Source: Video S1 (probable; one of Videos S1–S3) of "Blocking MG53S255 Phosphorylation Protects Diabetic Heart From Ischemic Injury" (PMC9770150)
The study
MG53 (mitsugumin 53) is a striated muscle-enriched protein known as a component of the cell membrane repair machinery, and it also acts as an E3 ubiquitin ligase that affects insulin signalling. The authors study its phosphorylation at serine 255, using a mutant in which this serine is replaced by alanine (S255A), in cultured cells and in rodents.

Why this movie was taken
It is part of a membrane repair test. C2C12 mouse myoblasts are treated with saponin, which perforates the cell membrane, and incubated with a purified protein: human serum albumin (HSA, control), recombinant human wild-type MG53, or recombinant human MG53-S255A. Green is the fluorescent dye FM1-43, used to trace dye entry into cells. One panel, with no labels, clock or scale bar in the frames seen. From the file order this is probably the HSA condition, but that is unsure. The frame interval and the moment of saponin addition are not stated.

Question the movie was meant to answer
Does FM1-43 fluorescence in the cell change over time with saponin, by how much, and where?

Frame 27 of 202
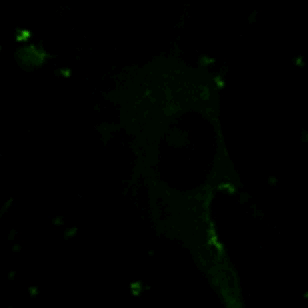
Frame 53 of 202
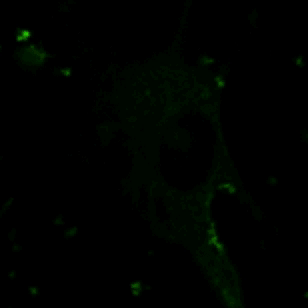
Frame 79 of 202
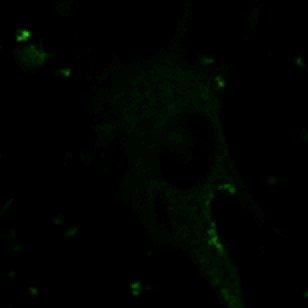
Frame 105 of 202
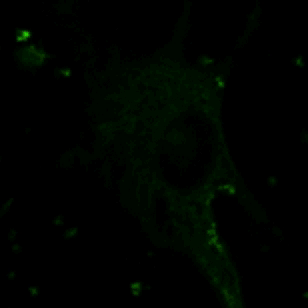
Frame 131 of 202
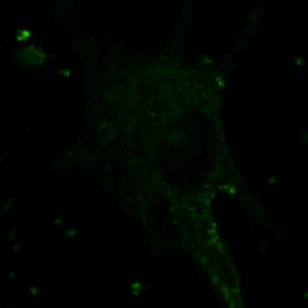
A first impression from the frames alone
Rounded dye-free compartments open in stained cytoplasm, multiply and gain rims. Seen: a stained area becomes a dark pocket by about frame 53. A smaller neighbour follows by about frame 79, and a ring-like one is distinct by about frame 157. By frames 184-202 several rounded outlines are visible, including a small ring close to, or within, the outline of the largest. Known: FM1-43 fluoresces in membrane and hardly at all in aqueous space, so a fluid-filled compartment should look like a dark disc with a rim. Inference: the cell makes large vacuoles (macropinosomes, swollen endosomes or dilated ER) or organelle-free blebs while dye uptake is still low. The first pocket comes before the late acceleration, so vacuole or bleb formation may be an early response and not a result of heavy loading. The background mentions only dye entry.

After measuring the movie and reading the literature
Membrane-rimmed pockets swell in saponin-damaged muscle cells
In two of three filmed muscle precursor cells exposed to saponin, clear membrane-rimmed pockets swelled within seconds to tens of seconds; they resemble the blisters already known from membrane damage, but their nature and cause were not tested here.

What cannot be tested comes first: there is no z-stack, no content marker and no saponin-free movie, and there is one cell per condition. What the pockets are, and that saponin causes them, is therefore inferred.

What is seen: in the main cell, one patch of stained cytoplasm loses its signal between about frames 20 and 56 (1.9 to 0.19), while the cytoplasm beside it rises from 3.9 to 6.3. The movie flickers every second frame. On odd frames alone the fall holds (3.5 to 0.37), but even frames are clipped to black there. A second pocket opens beside it at about frames 60-100. The pair grows to about 880 px by frame 151 and the outer rim moves outward. The third, upper ring never loses dye; only its outline appears. So "multiply" means two openings and one rim.

The background's guess about treatment was wrong. Figure 4G matches this cell to wild-type MG53, s001 to albumin and s003 to S255A. Pockets occur in two of three cells. The albumin cell has three that persist at fixed places and more by eye. One of its rims travels outward from y248 to y266 in 11 frames, and the region behind it darkens from 11.8 to 3.4. The S255A cell shows no persistent pocket, though its dye appears late and blurred lobes at its edge could be blebs out of focus.

Inference: the albumin pockets are most likely blisters of detached membrane. For the main cell this is favoured only modestly. Its pocket reads far below the thin margin (0.2 against 3-5), so it is not a thin place. Later the lumen gains signal while the medium outside does not, which speaks against a hole, although blur could contribute. A vacuole stays possible, since stained cytoplasm lies outside the rim.

The reader's early-response idea holds only as timing in this one cell. In the albumin cell, pockets appear as dye floods in, and the weakly loaded S255A cell shows none clearly; both fit swelling that follows damage.

The paper measures only dye brightness; its panels show pocket and balloons without comment. Blebbing is a recognised general response to membrane injury and has been filmed with FM1-43. What remains is a new instance of a known behaviour, and a caution that dye brightness does not record swelling.

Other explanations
1. Large internal vacuole (macropinosome, swollen endosome, ER): about 33% for the main cell, 12% for HSA. For: opens within stained cytoplasm, round inner ring; ER vacuolation after pore formation is known. Against: HSA pockets bulge the cell outline; macropinosomes under the saponin tubeimoside-1 began at 30 min, other cell and compound. Not excluded. 2. Gap through the sheet or retraction: about 8%. For: pocket equals medium (about 0) at frames 56-100. Against: at frames 187-202 it reads 6.0 and 4.0 at 10 and 18 px inside the lower rim, against 0.95 and 0.04 at the same distances outside; blur from all sides could contribute. 3. Thinning or focus change: about 3%; against: thin-margin comparison and no lateral drift; axial focus was not measured. 4. Codec or clipping: about 1%; flicker is in all movies, but the fall is local and present on odd frames alone. 5. Contrast only: rejected for the 2 pockets, true for the upper ring. 6. Saponin-independent stress (light, medium change): compatible with bleb or vacuole, cannot be tested.

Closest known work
Nearest: PMC6420883 (passages read), review: blebbing is a universal response to membrane injury by membrane-cytoskeleton detachment; also ER vacuolation. Differs: mostly pore-forming toxins. PMC3931818 (passages read): organelle-free blebs, with SLO pores repaired inside them, HEK 293 cells; differs in agent, cell and label. PMC12338662 (passages read): FM1-43 live imaging of blebbing and vesiculation after histones or ionomycin in endothelium; same dye, other injury, 60 min. PMC6169148 (passages read): a saponin gives macropinosomes from 30 min in colorectal cancer cells; slower. PMC3758302 (passages read): bleb as cortex detachment, neurons. Left as new: only the instance, i.e. pockets in saponin/FM1-43-treated C2C12 cells, one of them given rhMG53-WT. Searches showed titles and openings only; earlier MG53 saponin papers were not read in full, so a mention there is possible.

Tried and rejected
Codec flicker (odd/even split); lateral drift; thinning; contrast only (rejected for 2 pockets, accepted for the upper ring). Running-maximum loss scan: not usable as a counter, many hits from moving debris in s001 and s003. Closed-ring detector: finds the known pockets but also nucleus parts, so only hits that persist at one place and are seen by eye were used. My first s001 rim track started at its window edge (y250) and was repeated with a wide window. 'S255A prevents pockets' is not claimed.

